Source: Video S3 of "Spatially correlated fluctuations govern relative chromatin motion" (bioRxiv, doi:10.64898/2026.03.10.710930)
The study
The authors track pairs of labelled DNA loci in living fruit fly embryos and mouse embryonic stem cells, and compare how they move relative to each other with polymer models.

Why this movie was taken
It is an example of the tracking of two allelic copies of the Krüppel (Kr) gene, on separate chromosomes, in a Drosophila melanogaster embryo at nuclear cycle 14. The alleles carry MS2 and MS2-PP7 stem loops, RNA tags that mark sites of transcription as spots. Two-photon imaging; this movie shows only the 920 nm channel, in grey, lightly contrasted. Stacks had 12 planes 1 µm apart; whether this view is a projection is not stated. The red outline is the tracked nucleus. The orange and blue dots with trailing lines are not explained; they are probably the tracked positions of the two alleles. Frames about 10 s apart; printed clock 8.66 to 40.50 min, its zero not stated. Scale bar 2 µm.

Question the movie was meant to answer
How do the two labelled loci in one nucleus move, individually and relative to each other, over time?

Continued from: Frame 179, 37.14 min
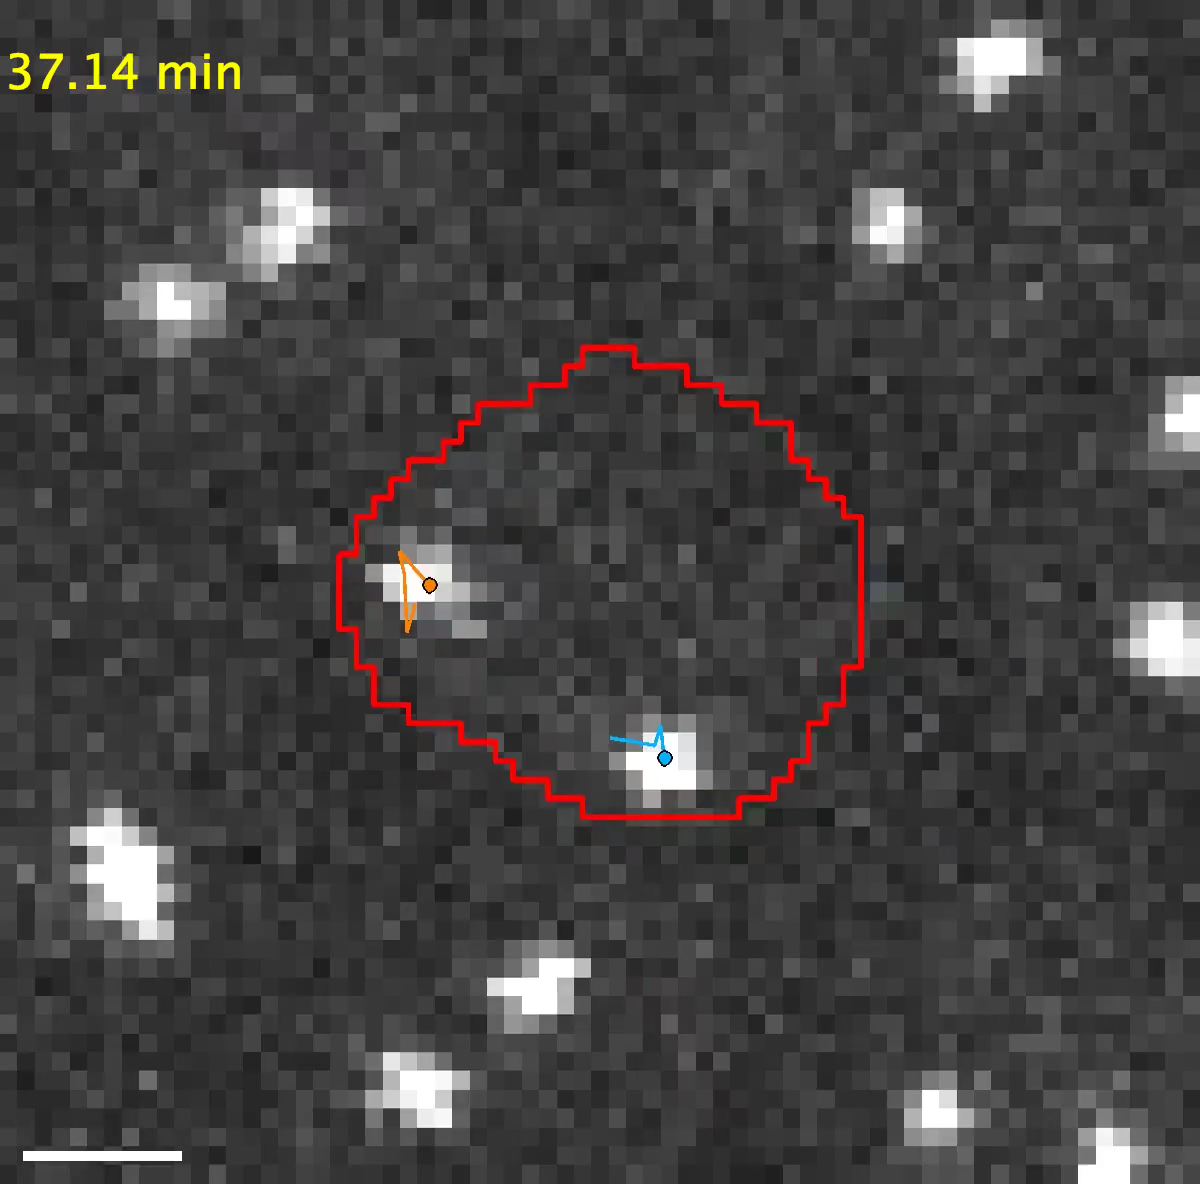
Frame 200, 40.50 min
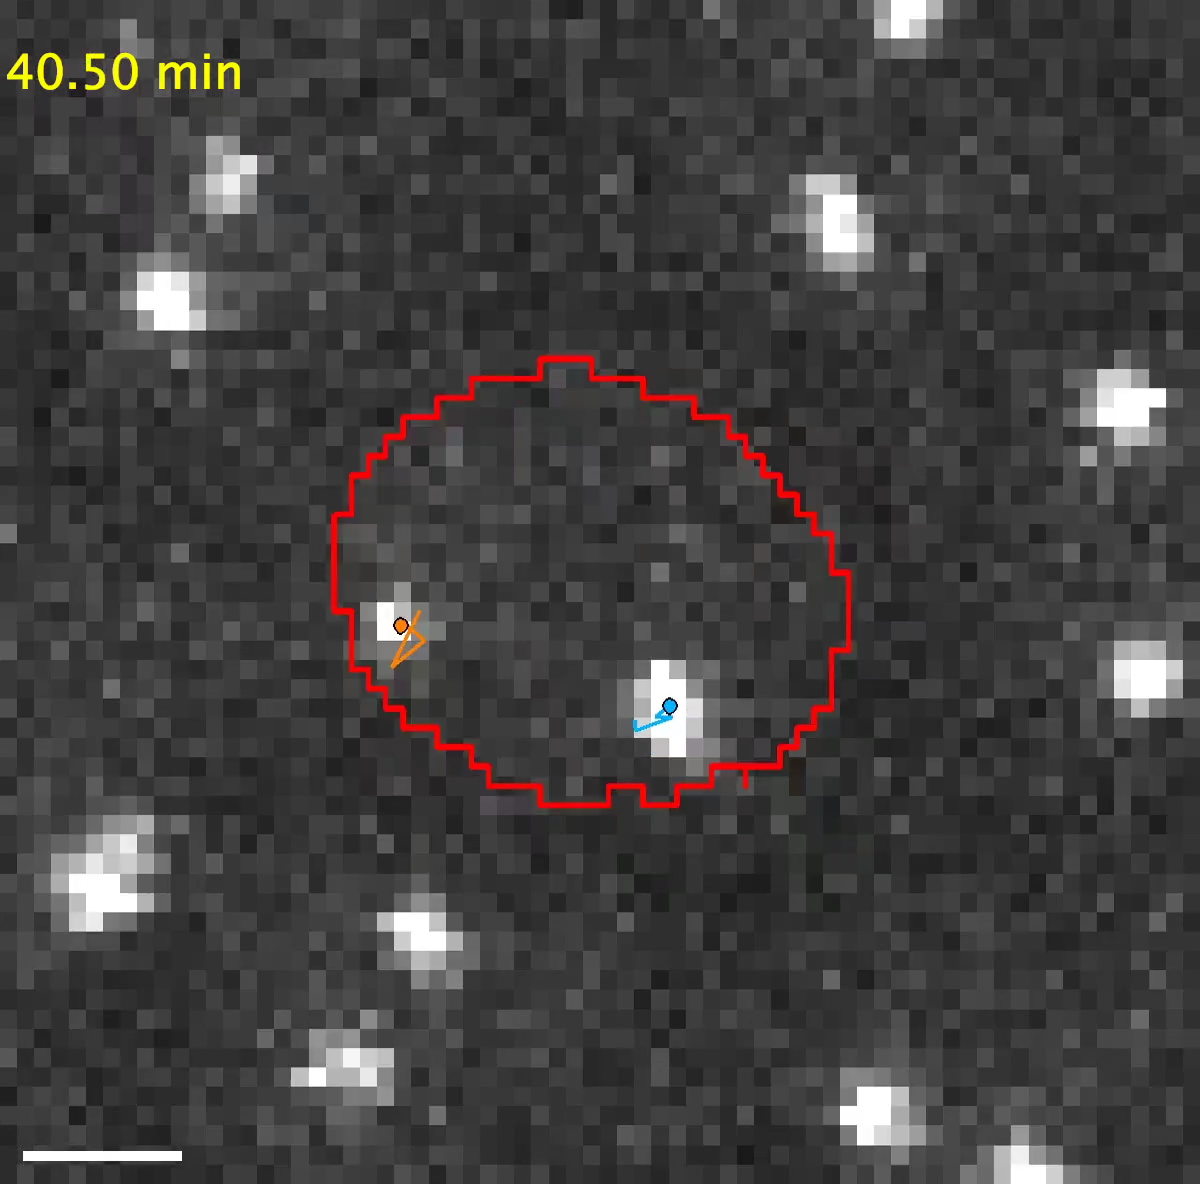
The Krüppel chromatin stays stretched before partly relaxing, and the two alleles remain unpaired at the movie's end. Their in-plane separation reaches about 4.05 µm at 37.30 min and 4.0 µm again at 37.62 min, the widest of the movie, so the stretch begun at 36.82 min lasts nearly a minute. The upper allele then recoils by about 1 µm in one 10 s step, dropping the gap to 3.5 µm. It rises to about 3.8 µm at 38.26 min, falls to 3.2 µm by 38.74 min, rebounds to 3.75 µm and finishes near 3.55 µm. The line joining the alleles turns by roughly 20°, mostly by 38.74 min, as the upper allele slips along the nuclear margin and its partner moves inward. A lower neighbouring pair barely turns over that period, so nuclear rotation or independent locus motion explains this better than whole-field rotation.

The upper allele dims and shrinks from 40.02 min, probably through fewer nascent transcripts; its partner stays bright. The close neighbouring sites remain merged while their long axis keeps turning, still compatible with paired alleles.

Over 32 min, the tracked alleles ranged between about 2.1 and 4.05 µm apart without meeting. Fast jitter on slower, incomplete relaxation fits tethered chromatin, though projection hides motion in depth.

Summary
Each nucleus of this cycle 14 embryo carries two Krüppel alleles on separate homologous chromosomes. Polymerases on a tagged allele hold nascent RNA that gathers coat protein, so a spot marks the gene only while it is transcribed. At 8.66 min one tracked allele is bright and the other barely visible; the second brightens within about a minute, probably as polymerases load. Both then stay active, with dimmer spells lasting one to several minutes (upper allele about 13.3–16 and 28.2–29.8 min, and from 40.02 min; lower allele about 19.7–23 min). These affect one allele at a time and are probably lulls in transcription.

Both loci jitter at every time step and usually double back, as expected for chromatin held by its chromosome. Larger stretches occur near 16.18, 22.58, 28.98, 31.5–32.5 and 36.82–37.62 min; some recoil within 20 s, others last a minute. In-plane separation is about 2.3 µm at the start, mostly 2.7–3.7 µm after 19 min and about 3.55 µm at the end. The alleles never meet. Unpaired homologues of another locus behave alike, usually over 1 µm apart with large, rapid changes [PMC8294847]. In the nucleus to the left, a single large spot, probably both alleles together, stays mostly merged.

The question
The movie answers this partly. Individually, each locus usually roams about half a micrometre over tens of seconds, with occasional excursions of about 1 µm. Relative to each other, the loci fluctuate between about 2.1 and 4.05 µm. The vector joining them changes by about 0.4 µm in 10 s, 0.6 µm in 40 s and 1.5 µm in 10 min, so it keeps wandering, but ever more slowly for the time allowed; rotation is included. The rise to 4.0 µm and return to 2.9 µm at 22.10–22.90 min shows fast recoil best, and 36.82–37.78 min a stretch that lingers. Shared shifts of all spots, as near 21.1 and 26.4 min, come largely from the view following the tracked nucleus, not from chromatin.

One nucleus, with depth not visible, cannot give a reliable scaling law, separate thermal from active forces, show whether distant loci are moved together, or test a polymer model.

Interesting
1. The large spot to the left resolves into two sites about 1 µm apart at 28.82 min, touches again by 28.98 min and keeps changing its long axis. It is the only active site in its nucleus, whereas surrounding nuclei usually show two, so it probably holds paired alleles that loosen briefly. Moderate confidence; overlap in depth, or one silent allele with separated sister chromatids, remain possible. By contrast, the lower left pair stayed close for about three minutes before 14.6 min and then parted. The PP7 channel and three-dimensional distances would test both.

2. The line joining the tracked alleles first turns about 50° one way by 13.5 min, then about 90° the other way by the end. The upper left pair does not share the first turn but shares the later one, as does the upper right pair; a lower pair does not. Nuclei may rotate slowly, adding apparent relative motion. Low to moderate confidence, since loci could drift independently. Tracking several landmarks per nucleus would separate these.

3. Some active spots elongate or split briefly; the upper tracked allele stays ragged from 32.34 to 32.98 min. Sister chromatids may be moving apart and together while both are transcribed. Low confidence, because motion during stack acquisition could mimic this. Faster stacks with a transcription-independent DNA label would test it.

